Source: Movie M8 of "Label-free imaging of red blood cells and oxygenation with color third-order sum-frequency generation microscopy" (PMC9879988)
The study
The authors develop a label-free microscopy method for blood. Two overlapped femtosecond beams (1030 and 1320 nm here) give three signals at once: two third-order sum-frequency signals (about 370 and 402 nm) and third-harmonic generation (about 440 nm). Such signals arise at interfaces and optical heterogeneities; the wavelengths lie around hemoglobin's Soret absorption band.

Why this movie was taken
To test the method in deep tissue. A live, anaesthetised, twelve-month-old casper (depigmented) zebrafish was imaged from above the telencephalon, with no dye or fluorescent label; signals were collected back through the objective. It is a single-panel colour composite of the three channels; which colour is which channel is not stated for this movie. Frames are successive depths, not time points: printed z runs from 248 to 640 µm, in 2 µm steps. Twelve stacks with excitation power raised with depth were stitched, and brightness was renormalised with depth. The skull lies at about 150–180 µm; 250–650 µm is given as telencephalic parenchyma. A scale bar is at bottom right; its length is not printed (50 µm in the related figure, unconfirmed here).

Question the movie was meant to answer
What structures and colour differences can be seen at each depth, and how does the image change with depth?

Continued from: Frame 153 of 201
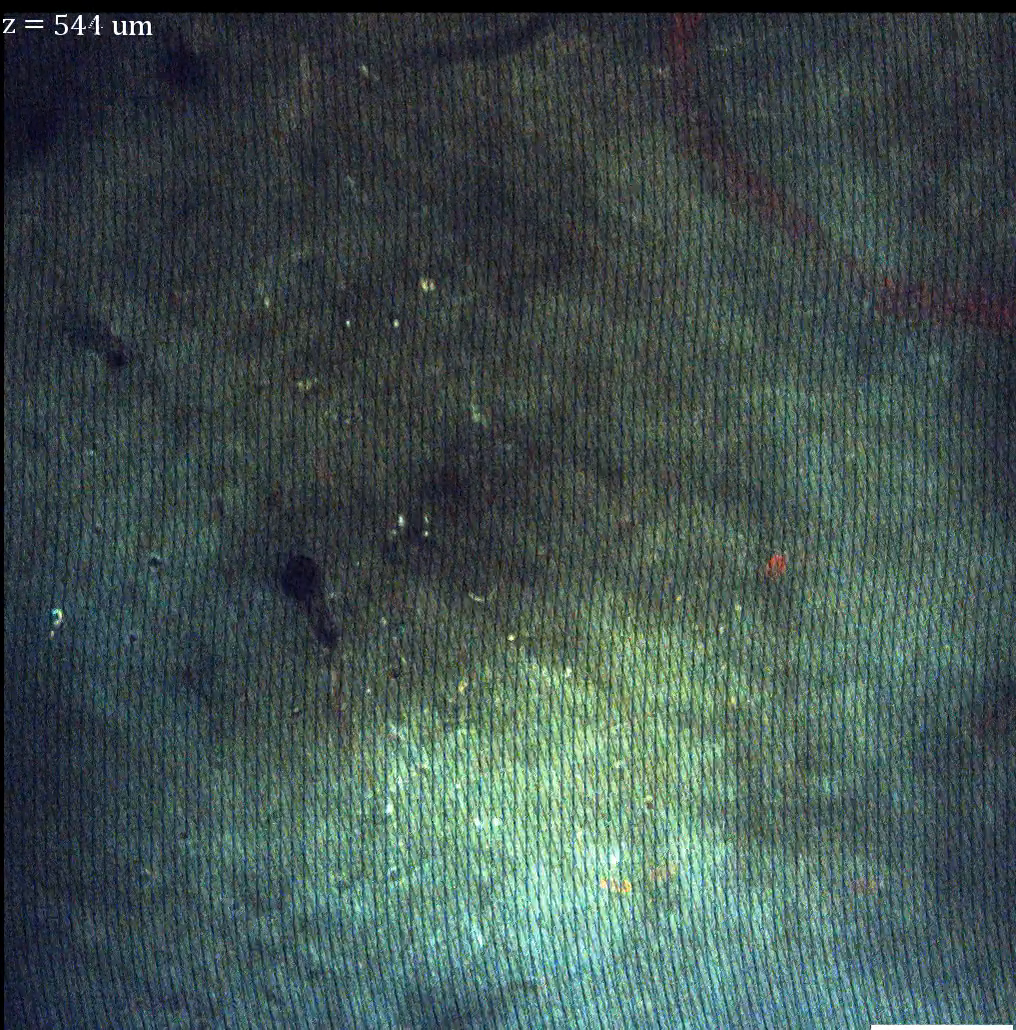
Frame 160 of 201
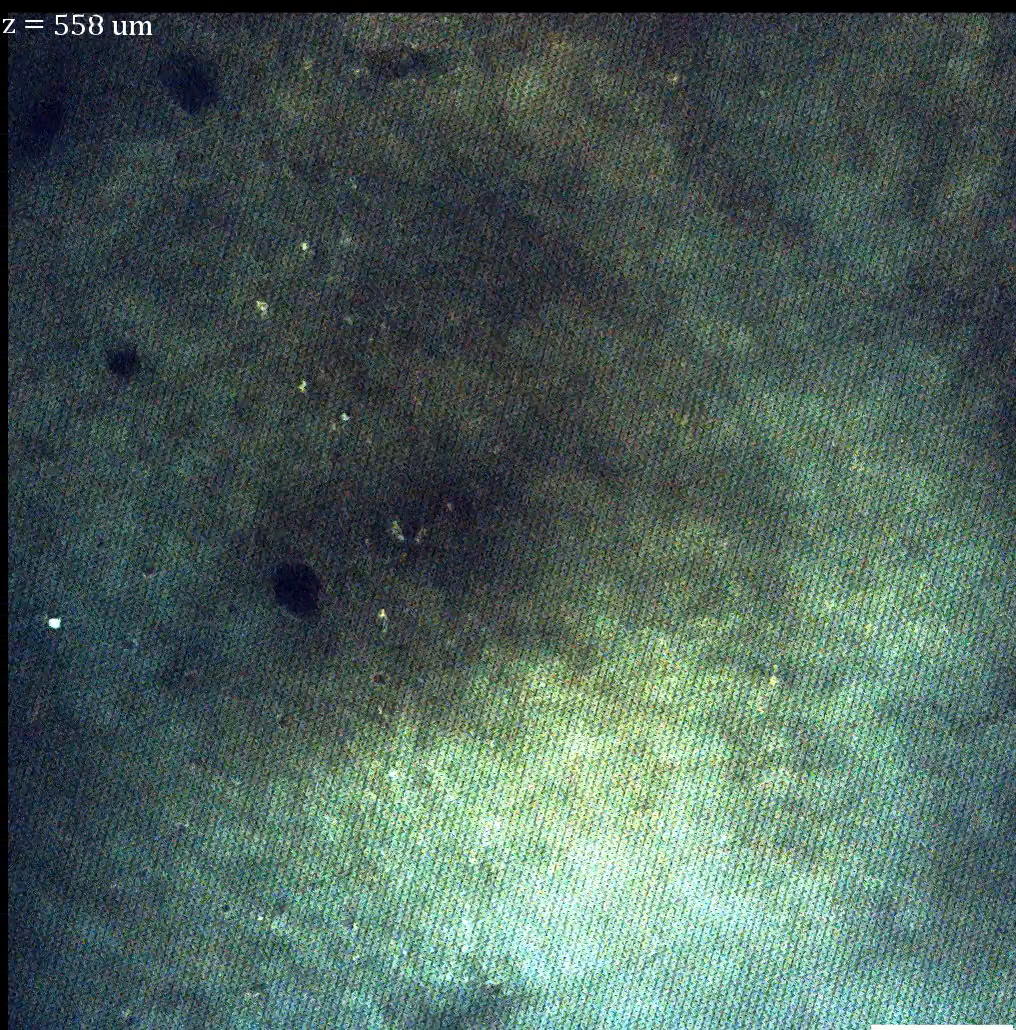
The deep telencephalon's small vessels drain into or branch from upright trunks here, and two such trunks are now cut alone. The near-side profile loses its tail by 552 µm while its round body stays sharp to 558 µm, and the tailed oval near the opposite margin rounds up in the same way. A tail that disappears so quickly fits a side branch passed by the plane better than a lasting shadow. Why these lumens look dark remains unsettled.

In the bright tissue, blood-like plugs lie along one line from 544 to 556 µm, and their positions and spacing shift between slices. This suggests red cells in a thin, nearly horizontal capillary, either moving or revealed as it tilts. Toward the far flank, one plug fades as another appears beside it.

The broad far-flank vessel gives way to a dim band, probably its shadow. Blood signal dwindles steadily from about 546 µm, and its last plugs vanish at 558 µm as brightness and border jump. Deepening loss of signal and a new stack both contribute, so this is not evidence of an avascular layer.

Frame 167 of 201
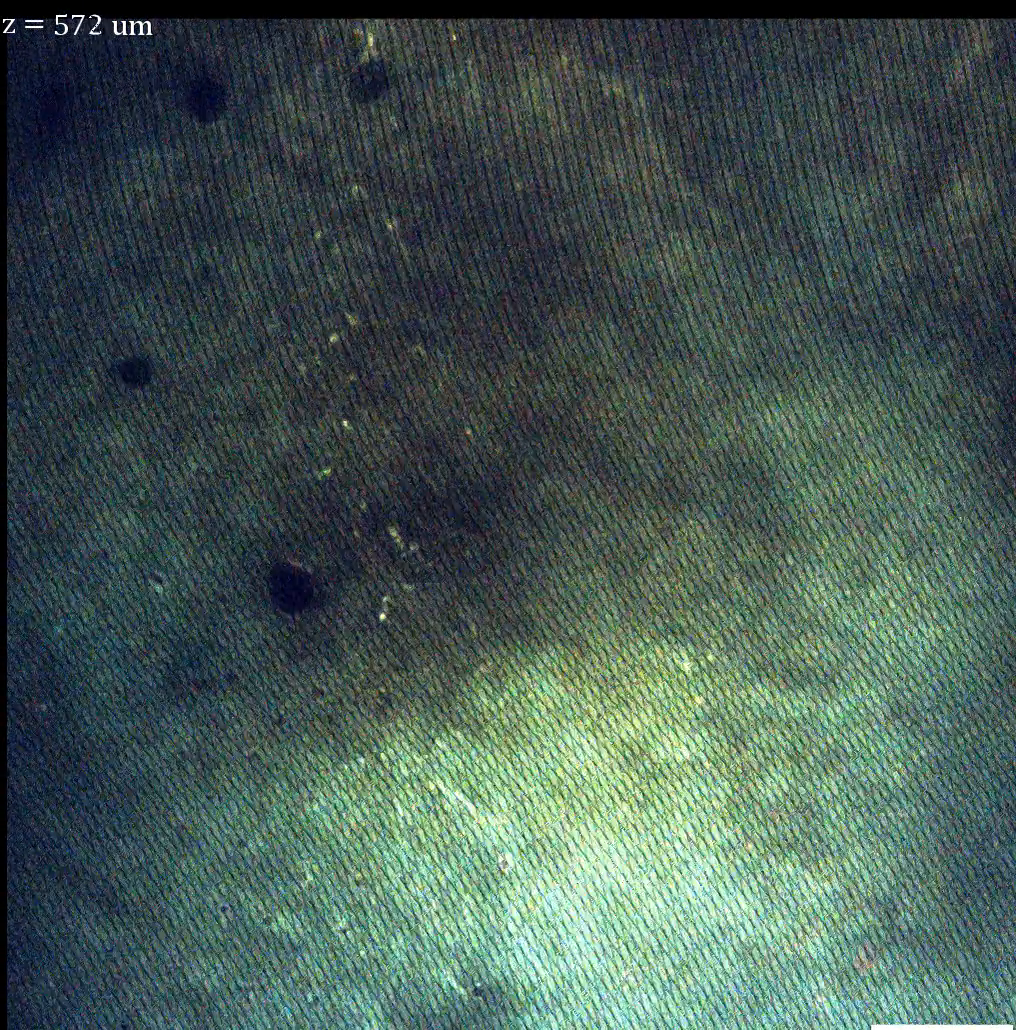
The deep telencephalon's blood supply now runs mainly in near-vertical trunks. A fourth vessel near the far margin, continuing the dark band seen there above, appears as an irregular, elongated dark profile at 558 µm and contracts to a round one by 568–572 µm, probably as it turns from an oblique to a steep course. The other sharp-edged lumens persist across these 14 µm. Two near the opposite margin shift slightly inward while the near-side trunk barely moves, so their slopes probably differ. A thin pale arc at the near-side trunk's edge at 572 µm could be its wall or a cell against it. The dark interiors still fit self-shadowing by blood above or plasma, but the fourth vessel is dark even where oblique, which self-shadowing explains less well.

The granules now form a loose, winding file from that margin into the central patch, perhaps following a vessel or fibre tract. A pale streak in the bright tissue from about 568 µm could be a myelinated fibre or capillary wall. The isolated bright body near the edge fades by 570 µm, so it is compact, not an upright process. Striped noise now hides cell-scale texture, so absent somata mean little.

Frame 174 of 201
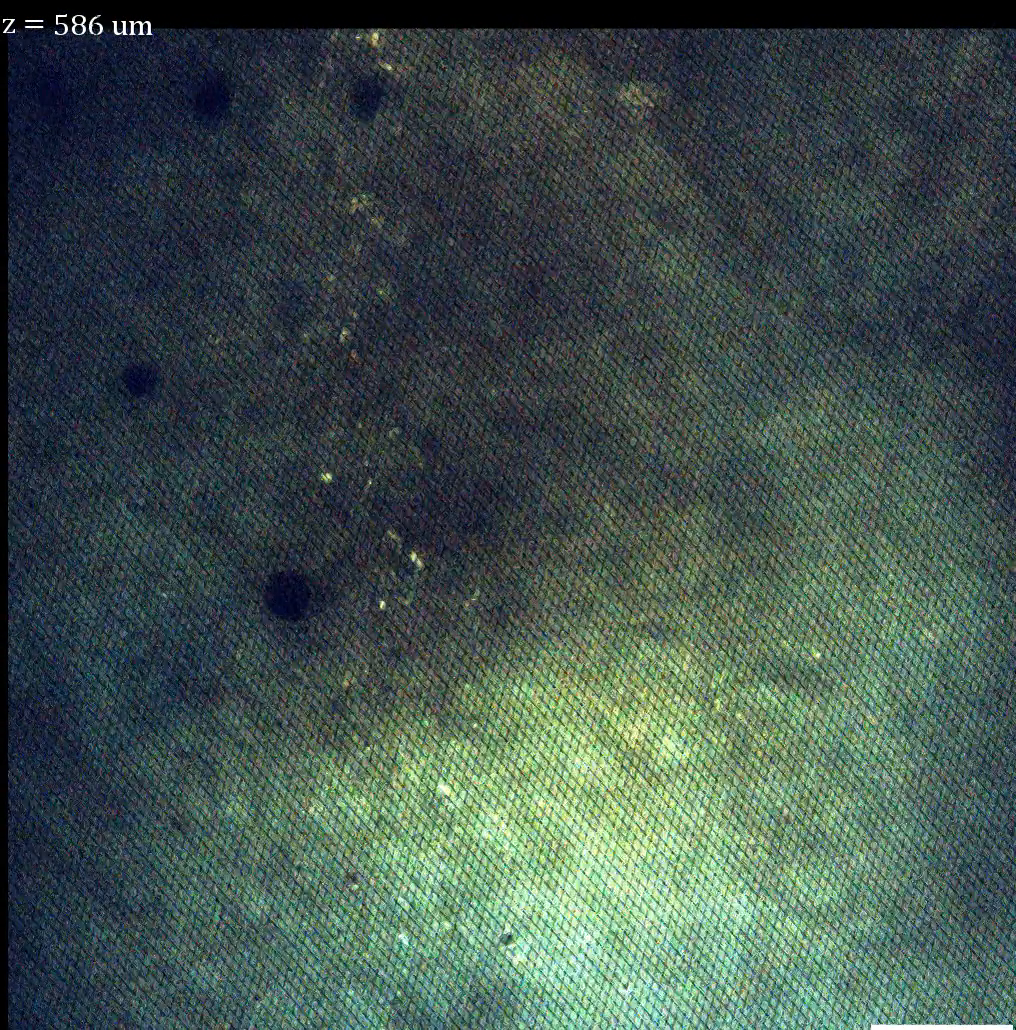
The deep telencephalon is still crossed by the same upright trunks, with little new vascular branching over these 14 µm. The near-side trunk loses the pale arc at its edge and is cut as a nearly circular lumen by 586 µm, so the arc was a local feature such as a cell or a patch of wall. The lumens stay sharp-edged and free of clear blood signal over this whole interval. Such constant darkness makes chance plasma gaps unlikely. Absorption of the returning signals by the blood column above is one explanation, but the smaller capillaries have also lost their blood signal at this depth, so blood may simply go undetected.

The pale streak in the bright tissue remains linear to about 580 µm, then shrinks to a compact spot, as expected if a fibre or capillary wall tilts away from the plane. The granules continue down the winding file, with a short rod near the central patch and a cluster toward the far margin, so they form a deep column rather than a layer. Their identity remains open.

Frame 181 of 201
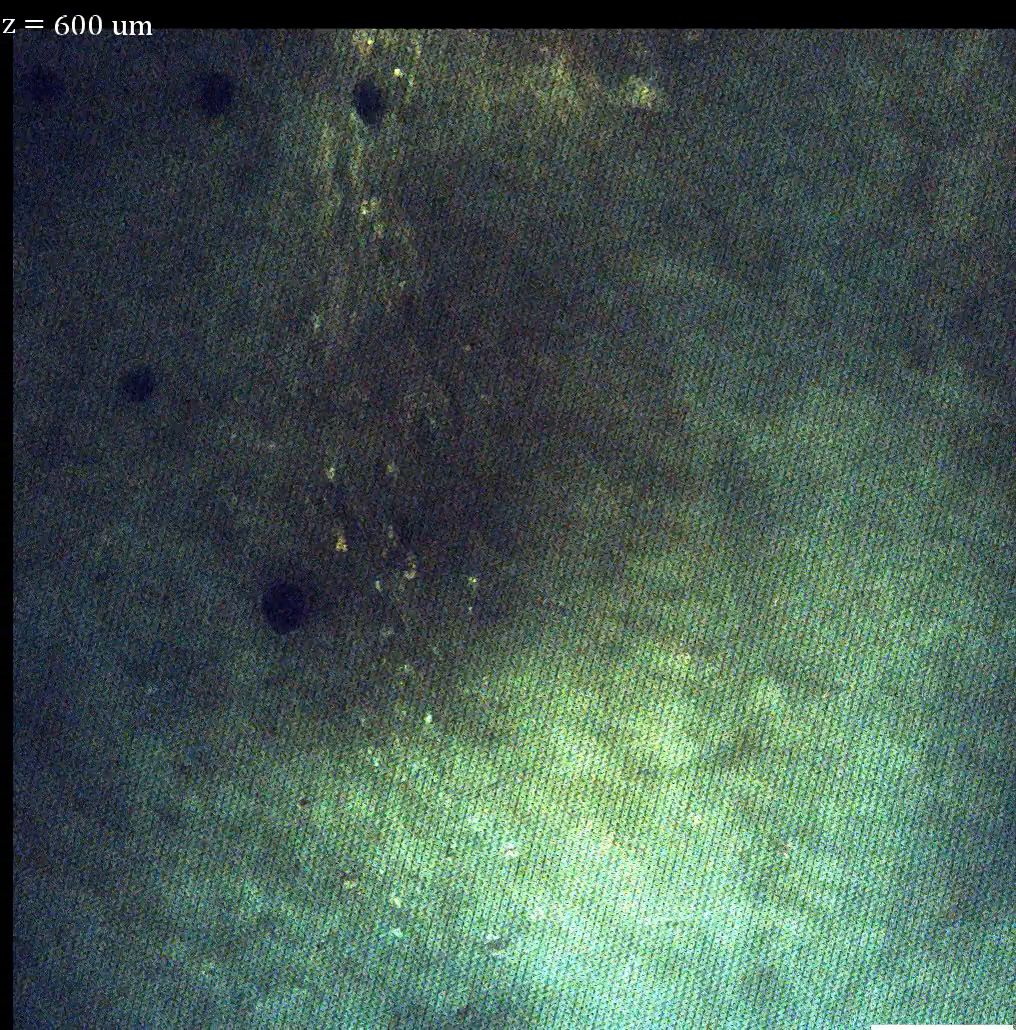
A bundle of fine fibres seems to enter the deep telencephalon here, alongside the upright trunks. Faint lengthwise streaks appear near the lumen at the margin from about 590 µm, strengthen by 596–598 µm, and form a parallel-stranded band at 600 µm. The strands run with the granule file toward the central patch, favouring the earlier idea that the file follows a tract. Myelinated axons would give strong lipid-interface signal, but radial-glial processes or vessel walls are also possible. The sudden gain at 600 µm comes with a border and texture shift suggesting a new stack, though the streaks were already present above.

The lumen beside the band becomes a slightly tapered oval, perhaps through tilt or a small branch, while the near-side trunk stays round. The lumens remain dark across the probable stack change, which further disfavours chance plasma gaps; shadowing by blood above or undetected blood would both last like this. Granules scatter onward into the bright tissue, still unidentified.

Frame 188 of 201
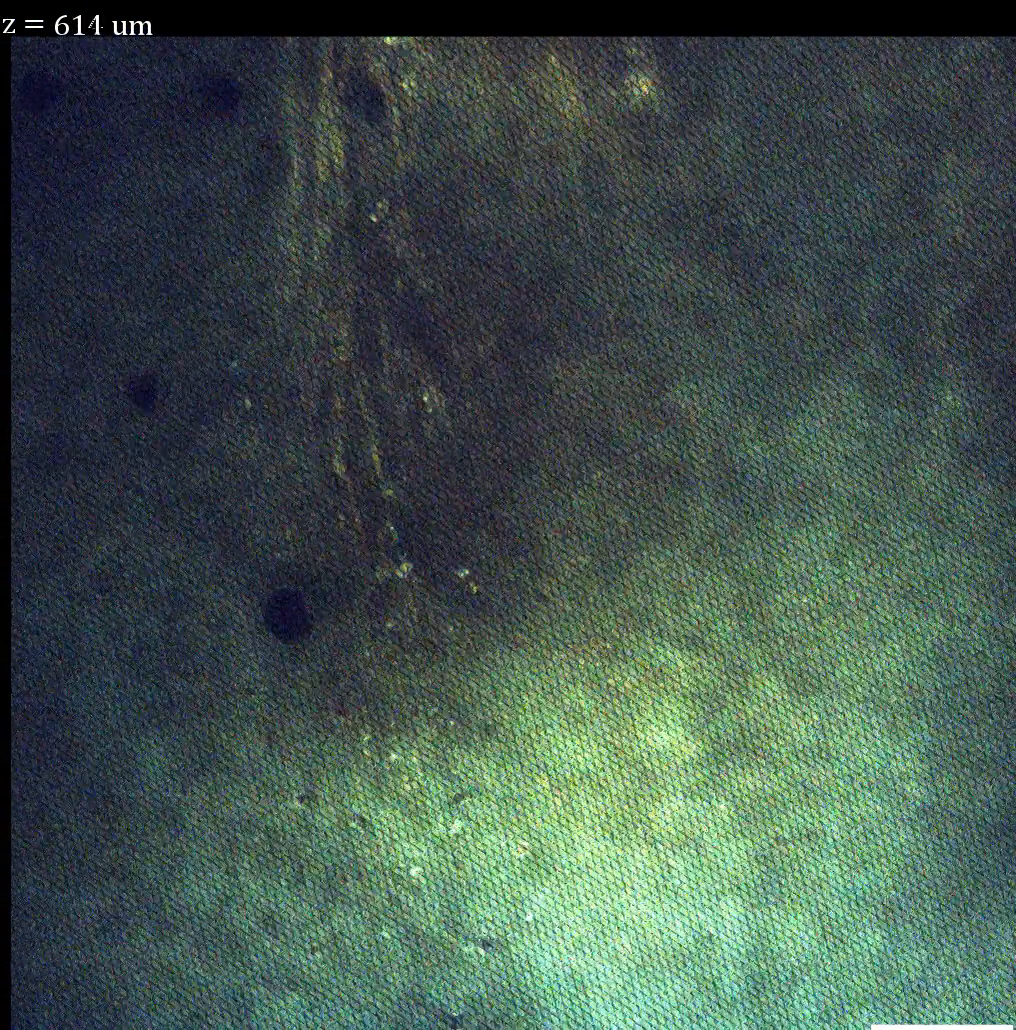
The fibre bundle now runs well into the deep telencephalon, and the plane follows it lengthwise. The short streaks of 600 µm lengthen through 604 µm, and by 608–612 µm separate strands extend from the margin through the central patch, diverging slightly as they reach the granules near the near-side trunk. Strands that stay in view over several slices while spreading apart suggest a shallowly descending, loosely packed tract. Myelinated axons, whose lipid sheaths give strong interface signal, are the likeliest source, though radial-glial processes remain possible. Vessel walls now seem less likely for most strands, because no clear paired walls or blood-like plugs accompany them.

The lumen beside the bundle loses its crisp edge by 614 µm and its interior turns greyer, perhaps as the vessel bends away and leaves a shadow. The near-side trunk stays round and dark. Several granules in the bright tissue abut small dark spots, possibly cells or capillaries. The surrounding bright tissue otherwise changes little.

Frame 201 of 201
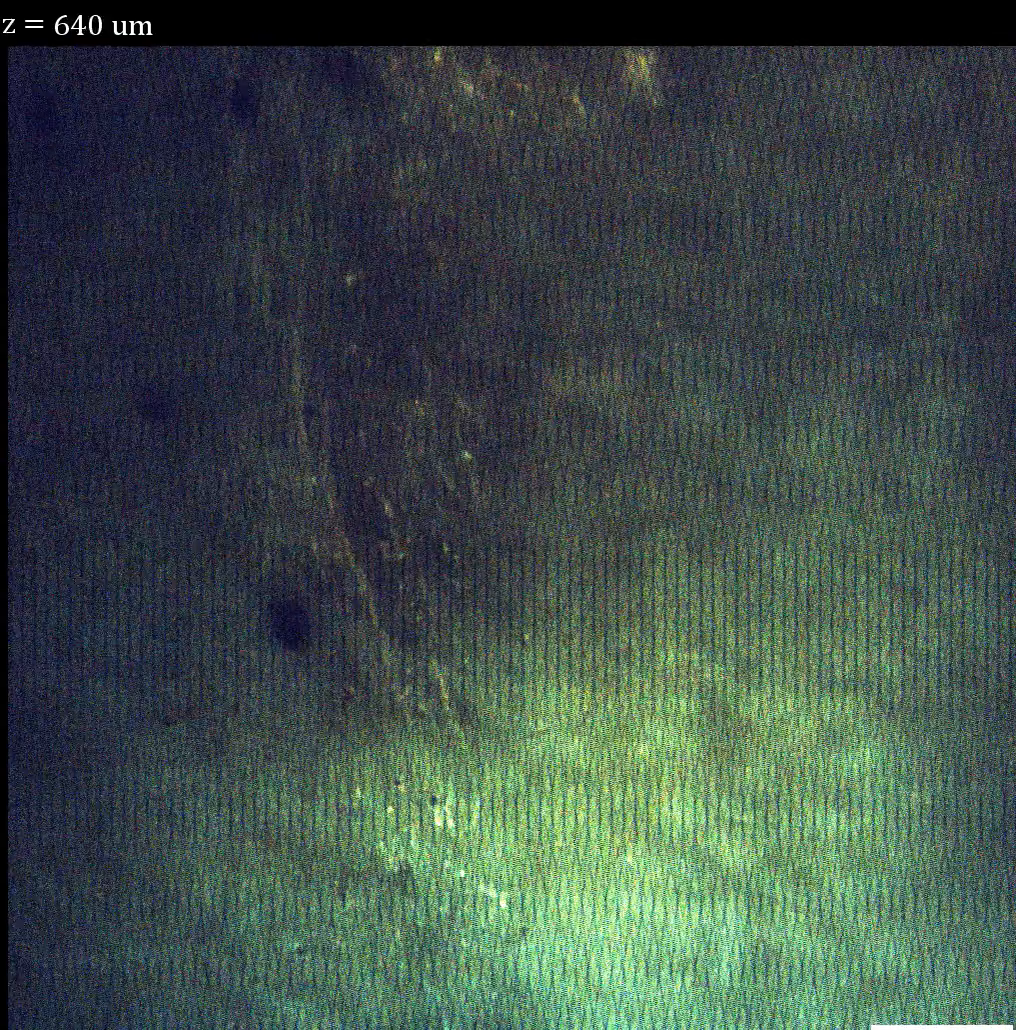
The fibre bundle proves to be a curving tract that descends past the near-side trunk toward the bright tissue. Its strands dim first near the margin after about 622 µm, while the segment beside the trunk sharpens. By 632–640 µm one long, smooth strand bends around that side of the trunk, with shorter parallel ones alongside. This inward shift with depth fits a gently sloping tract, probably of myelinated axons, though radial-glial processes are not excluded.

Several granules in the central patch lengthen into short streaks along the same direction from 618 µm, and rod-like bodies gather beyond the tract's inner end. Some earlier "granules" may therefore be fibres cut obliquely; others remain unidentified.

The near-side trunk persists but becomes oval and soft-edged by 640 µm, and the other lumens blur or fade. Vessels could be bending away and leaving shadows, but scattering and noise at this depth also erase edges. No clear blood-like plugs remain, which likely reflects lost signal rather than absent capillaries.

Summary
The telencephalon supplies its neurons and neuropil through vessels that enter along surface grooves, branch into capillaries and connect with wider deep vessels. These are depths, not times. The convex brain surface enters focus at 244–268 µm, beneath streaked structures of uncertain identity. From about 270 to 390 µm, capillaries carry spaced, blood-like plugs, probably nucleated red cells separated by plasma. Two wide vessels meet near the near flank at 390–394 µm, and the vessel below that fork steepens into a trunk that can be followed to 640 µm. A larger junction appears at 444–460 µm. Its limbs diverge and descend, leaving dark trails below, as expected if overlying blood absorbs or scatters light. A broad, densely filled vessel crosses at 516–536 µm. From 516 µm the near-side trunk is dark, and deeper steep vessels also appear as dark, round lumens; blood signal dwindles from about 546 µm and is almost gone by 558 µm. A probable fibre tract emerges from about 590 µm and curves past the trunk by 640 µm. Flow direction, and therefore artery or vein, stays unknown. Presumed neuronal somata are recognisable only in the shallower slices.

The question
Partly answered. The shape and branching of vessels and the distinct channel balance of their contents are clear at 388 µm (frame 75) and 488 µm (frame 125), where blood differs sharply from parenchyma. Hemoglobin is the likely cause. In the study's labelled recording from another view of a live adult zebrafish (Movie M7), red cells stand out by an excess of the 440 nm third-harmonic signal, and the blood here looks alike; the unstated channel assignment still prevents a spectral test in this movie. At 558 µm (frame 160) dark lumens and granules dominate; at 640 µm (frame 201) fibres remain visible but cell-scale detail is poor. Parenchymal channel balance and brightness jump every 42 µm from 306 to 600 µm, matching stack joins. The overall shift with depth therefore cannot be read as tissue composition, and missing blood signal does not prove missing vessels.

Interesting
1. Capillary plugs appear and vanish between neighbouring slices of one stack: at 390–396 µm an upright capillary alternates dark, filled, dark, filled. Red cells probably pass intermittently, so local oxygen delivery may fluctuate. The exchange at 346–348 µm is weaker evidence because it spans a stack join. Movie M7 shows single red cells changing position along a vessel between frames 1.7 s apart, so such movement is expected. Confidence is fairly high for movement and low for any effect on oxygen. Repeated imaging at one depth, with labelled plasma and red cells, would measure it.

2. Parallel strands at 590–640 µm curve past a trunk, and some granules lengthen along them. This could be a myelinated tract running beside a vessel; in mouse cortex, myelinated fibres give third-harmonic signal without a label (PMC6606705). Confidence is moderate for a tract and low for myelin; radial-glial processes remain possible. Myelin, axon and glial reporters in the same volume would decide, and a microglial or lipid label could identify the remaining granules.

3. Steep trunks stay dark over tens of micrometres while a horizontal vessel at 526–530 µm looks blood-filled. Self-shadowing by the blood column is possible, but confidence is low: the near-side trunk was dark at 474–496 µm, blood-filled at 502–514 µm and dark again exactly at the stack join at 516 µm, and a fourth vessel is dark even where oblique. Weak detection of blood at depth or cell-poor plasma could also explain it. Red-cell and plasma labels with longer-wavelength emission would separate these.

